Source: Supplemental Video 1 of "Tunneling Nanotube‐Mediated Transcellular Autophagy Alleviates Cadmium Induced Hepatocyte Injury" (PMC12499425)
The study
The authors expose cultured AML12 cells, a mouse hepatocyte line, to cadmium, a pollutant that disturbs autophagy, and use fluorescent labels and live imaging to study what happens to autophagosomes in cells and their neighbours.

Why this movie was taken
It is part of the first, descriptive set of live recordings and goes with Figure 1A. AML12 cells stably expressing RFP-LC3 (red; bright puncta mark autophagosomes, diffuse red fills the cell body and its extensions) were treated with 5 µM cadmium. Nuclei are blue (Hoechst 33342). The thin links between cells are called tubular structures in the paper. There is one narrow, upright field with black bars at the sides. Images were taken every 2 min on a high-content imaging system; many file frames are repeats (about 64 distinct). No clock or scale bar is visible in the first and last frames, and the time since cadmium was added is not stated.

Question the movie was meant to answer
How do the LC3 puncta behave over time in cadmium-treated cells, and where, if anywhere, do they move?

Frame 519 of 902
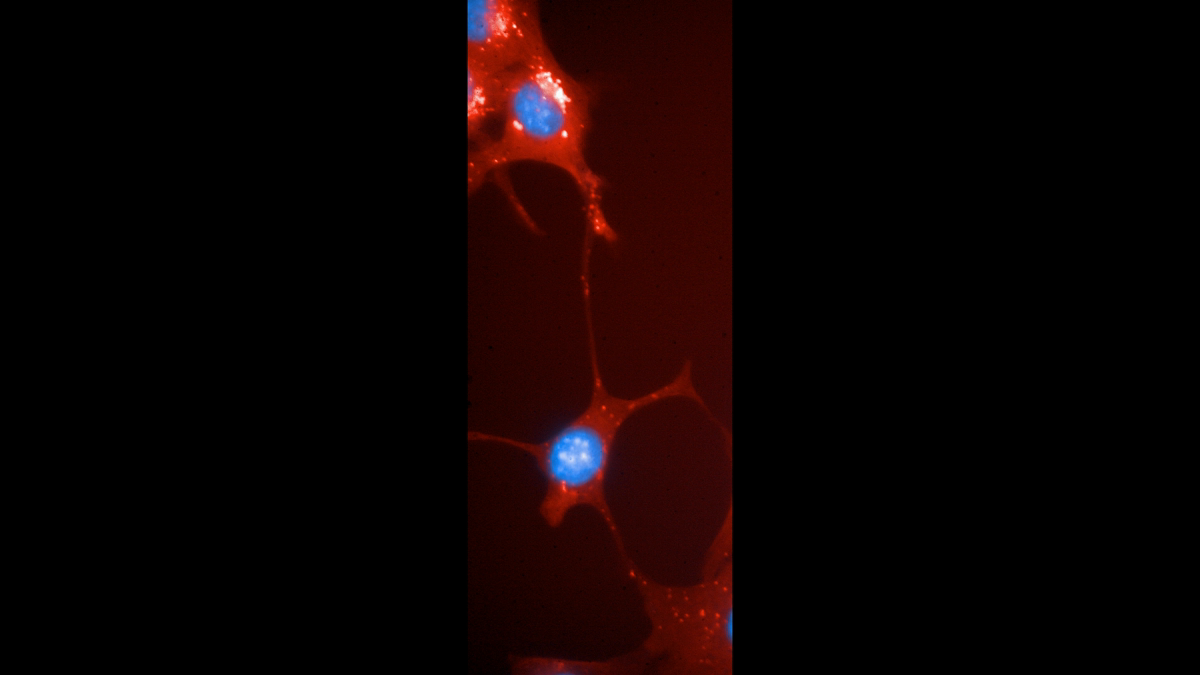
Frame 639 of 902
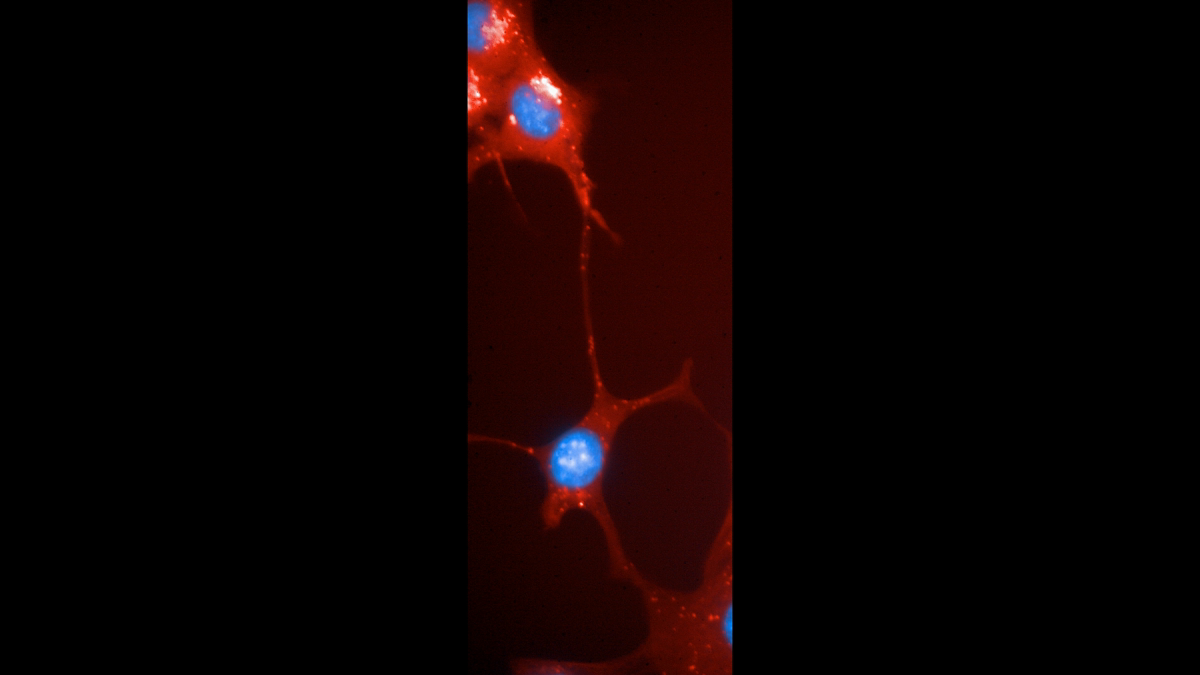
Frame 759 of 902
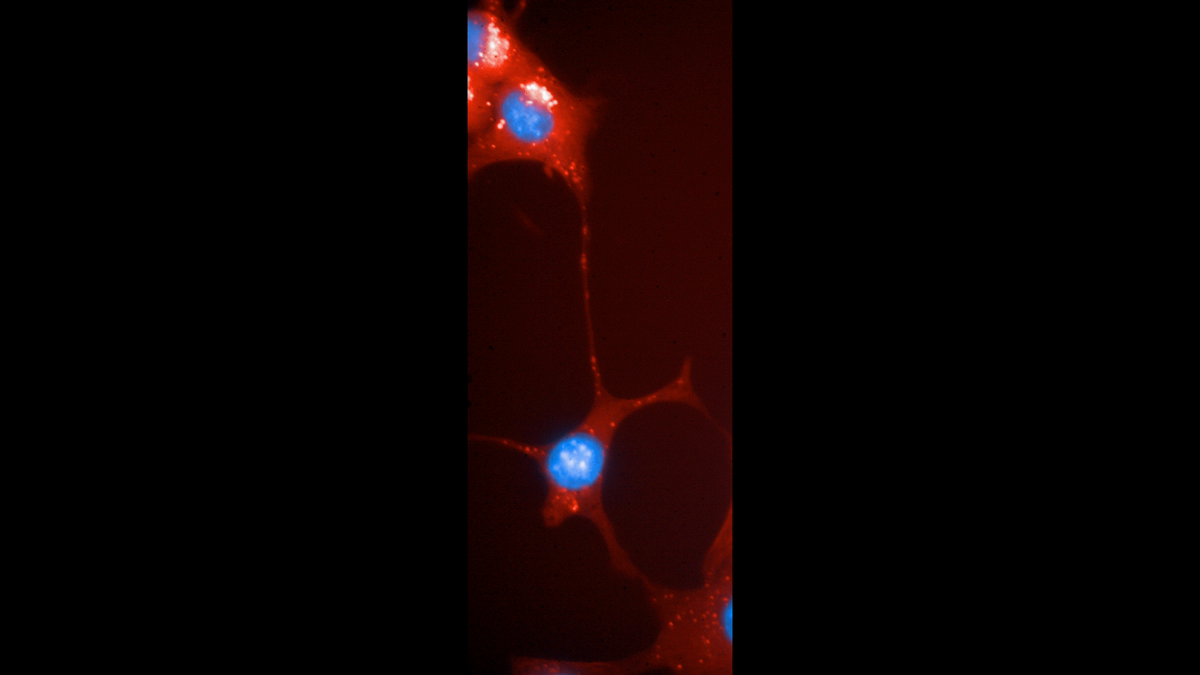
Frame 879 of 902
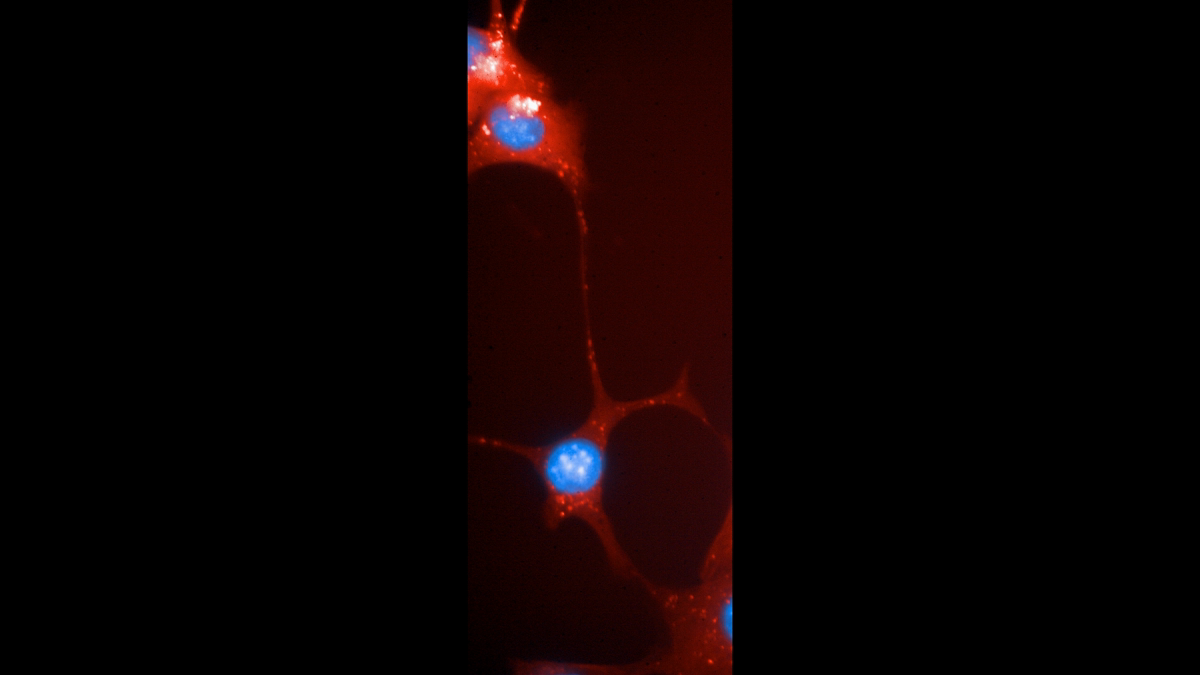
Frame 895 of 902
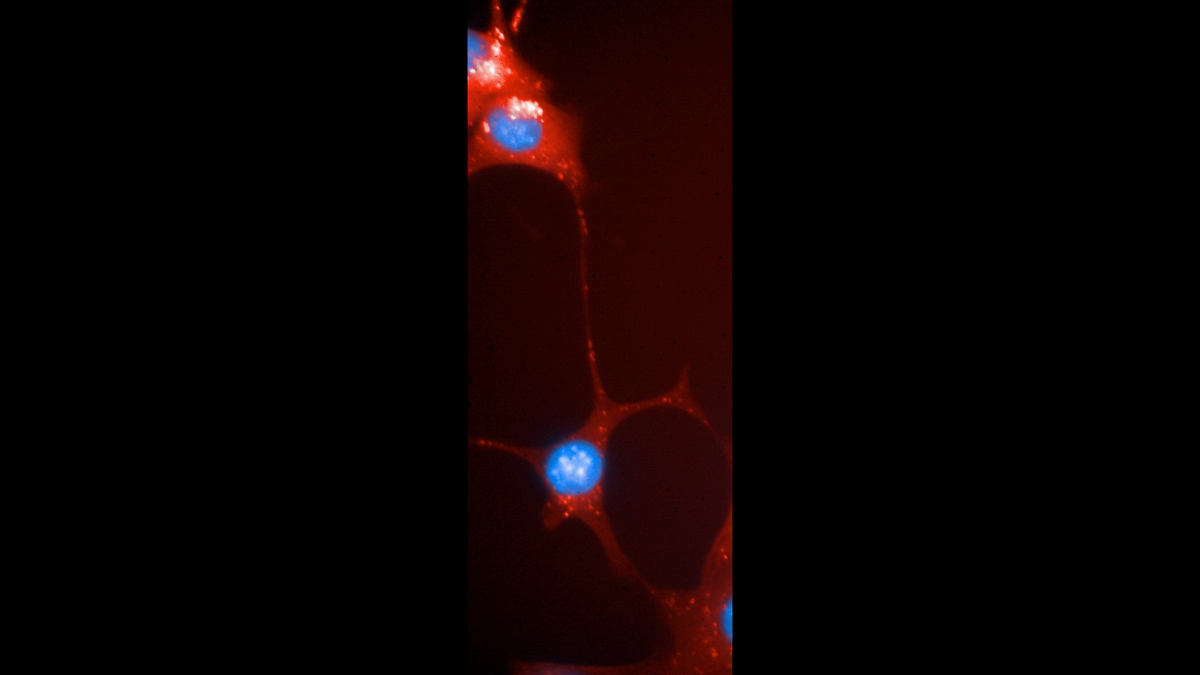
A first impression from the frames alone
Retraction of the receiving protrusion delivers queued LC3 puncta, so entry need not be motor-driven. In the frames, puncta gather where the link meets the protrusion. The upper cell then retracts that protrusion (about frames 665-759) and the puncta end up in the cell body's corner. Inference: uptake could have two steps, motor transport along the tube and then contractile reeling-in of the queue. The background describes only tubes and puncta, not this second step.

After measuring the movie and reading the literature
Particles move inward as a cell arm shrinks
In one cell, fluorescent autophagy particles sitting in an arm at the end of an intercellular link moved into the cell's corner while that arm shrank, but particles in the link moved just as fast, so the shrinkage cannot be said to have pulled them in.

The decisive tests are missing or came out against the idea, so they come first. The claim that retraction delivers the cargo needs an actin or myosin perturbation, a receiver in another colour and a protrusion that does not retract; none exists here. It also needs the queue to follow the shrinkage and to behave differently from puncta in the link. Neither held.

What is seen, in one protrusion of one cell pair, is this. After removing repeats the movie has 61 images, 2 min apart. LC3 puncta climb the link and reach its bend, joining others already in the upper cell's protrusion. There is little net movement there for about 24 min (images 14-26). The protrusion then shrinks from about 2,000 pixels to almost none. Two of two clusters that I followed by template move inward during this time while the body edge stays put. Punctate signal peaks first in the protrusion, then the neck, then the corner. So puncta do go in as the arm shrinks, starting far earlier than frame 665.

Cause is another matter. Unselected puncta in the protrusion move at -1.85 and -1.69 px per image in the two main windows; puncta in the link move at -2.00 and -1.91. Inward motion persists in 3 of 5 tracks after the arm has gone. With trends removed, cluster position and area correlate negatively (-0.53, -0.63), opposite to the prediction. The conspicuous tip recoil follows most of the drift. The two clusters do share motion (r 0.70), which fits bulk flow or a general change in transport equally. The corner gains far less signal than the protrusion loses, and one punctum descends from the upper cell's own body. Both cells carry one label, so donor and receiver are not established.

Video 2 shows no matching event (0 of 1), and is not a fair test because the process that withdraws is RFP-filled.

Fig. 1A of the source already pictures the sequence, arrows up to the corner at 94-106 min, without analysing it. Figs 2 and 3, the graphical summary and supplement text do not address entry. The nearest opened mechanism is actin retrograde flow carrying virus along protrusions.

Verdict: inward movement during shrinkage is real in 1 of 1 case; delivery by retraction is undetermined and now less likely than ordinary transport. What remains new is a timed description of one pictured event.

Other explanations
1. Retraction or resorption of the protrusion carries the queue (the reader's idea); ~0.25. For: 2 of 2 followed clusters move in during shrinkage, with the body edge still; A-B detrended r 0.70. Against: link puncta as fast, motion continues after the area is gone, no positive area coupling, tip recoil comes late.
2. Whole-cell or field drift; ~0.05 for the main drift. Nucleus moves only -0.44 and +0.17 px/frame in images 32-38 and 38-44. It does explain the early outward shift.
3. Corner puncta partly belong to the upper cell; ~0.5, can coexist with any of these. For: same label in both cells, puncta present in the protrusion at the start, 1 punctum seen descending. Against: A and B trace back to the protrusion, though not back through the link.
4. Common cause (change in spreading or tension) alters both transport and shape; ~0.2. Not testable here.
5. Imaging artefact; <0.05. Repeats removed; bleaching cannot create displacement.

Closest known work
Nearest: PMC2518865 (opened by passages): virus on actin-rich protrusions and retraction fibres is carried to the cell body by actin retrograde flow (2.2±0.8 µm/min), stopped by blebbistatin. Same: inward carriage on a protrusion. Differs: cargo outside the membrane, mechanism tested; here LC3 puncta, clusters at ~0.5-0.6 µm/min (scale estimated from Fig. 1A), mechanism untested.
PMC12499425 (source, opened): same event pictured, not analysed.
PMC5400557 (opened by passages): autophagosome/lysosome transfer through TNTs; no retraction-linked entry in those passages.
PMC13325970 (opened by passages): TNT lysosome sharing; no such step found.
PMC4476149 (opened by passages): lipid droplets in TNTs, resemblance to retraction fibres.
PMC13578904 (abstract opening only): myosin-II-independent contraction in membrane nanotubes.
Left as new: only a timed description, in one cell pair, of LC3 puncta passing from protrusion to corner while the protrusion shrinks.

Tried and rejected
Rejected as measures: neck width and per-row peaks, too noisy; nearest-neighbour line crossing, failed its positive case at y=185. Withdrawn from my first report: 'about an hour' of waiting (measured stillness is images 14-26, ~24 min); the claim that link motion was half as fast (one punctum only; the unselected tracks show equal speed); probability 0.55 for shared flow/shrinkage as carrier. Signal balance does not close even after background normalisation, which is a crude bleaching correction. Area coupling tested raw, stepwise, lagged and detrended: only raw trend is positive. Video 2 searched, no matching event.

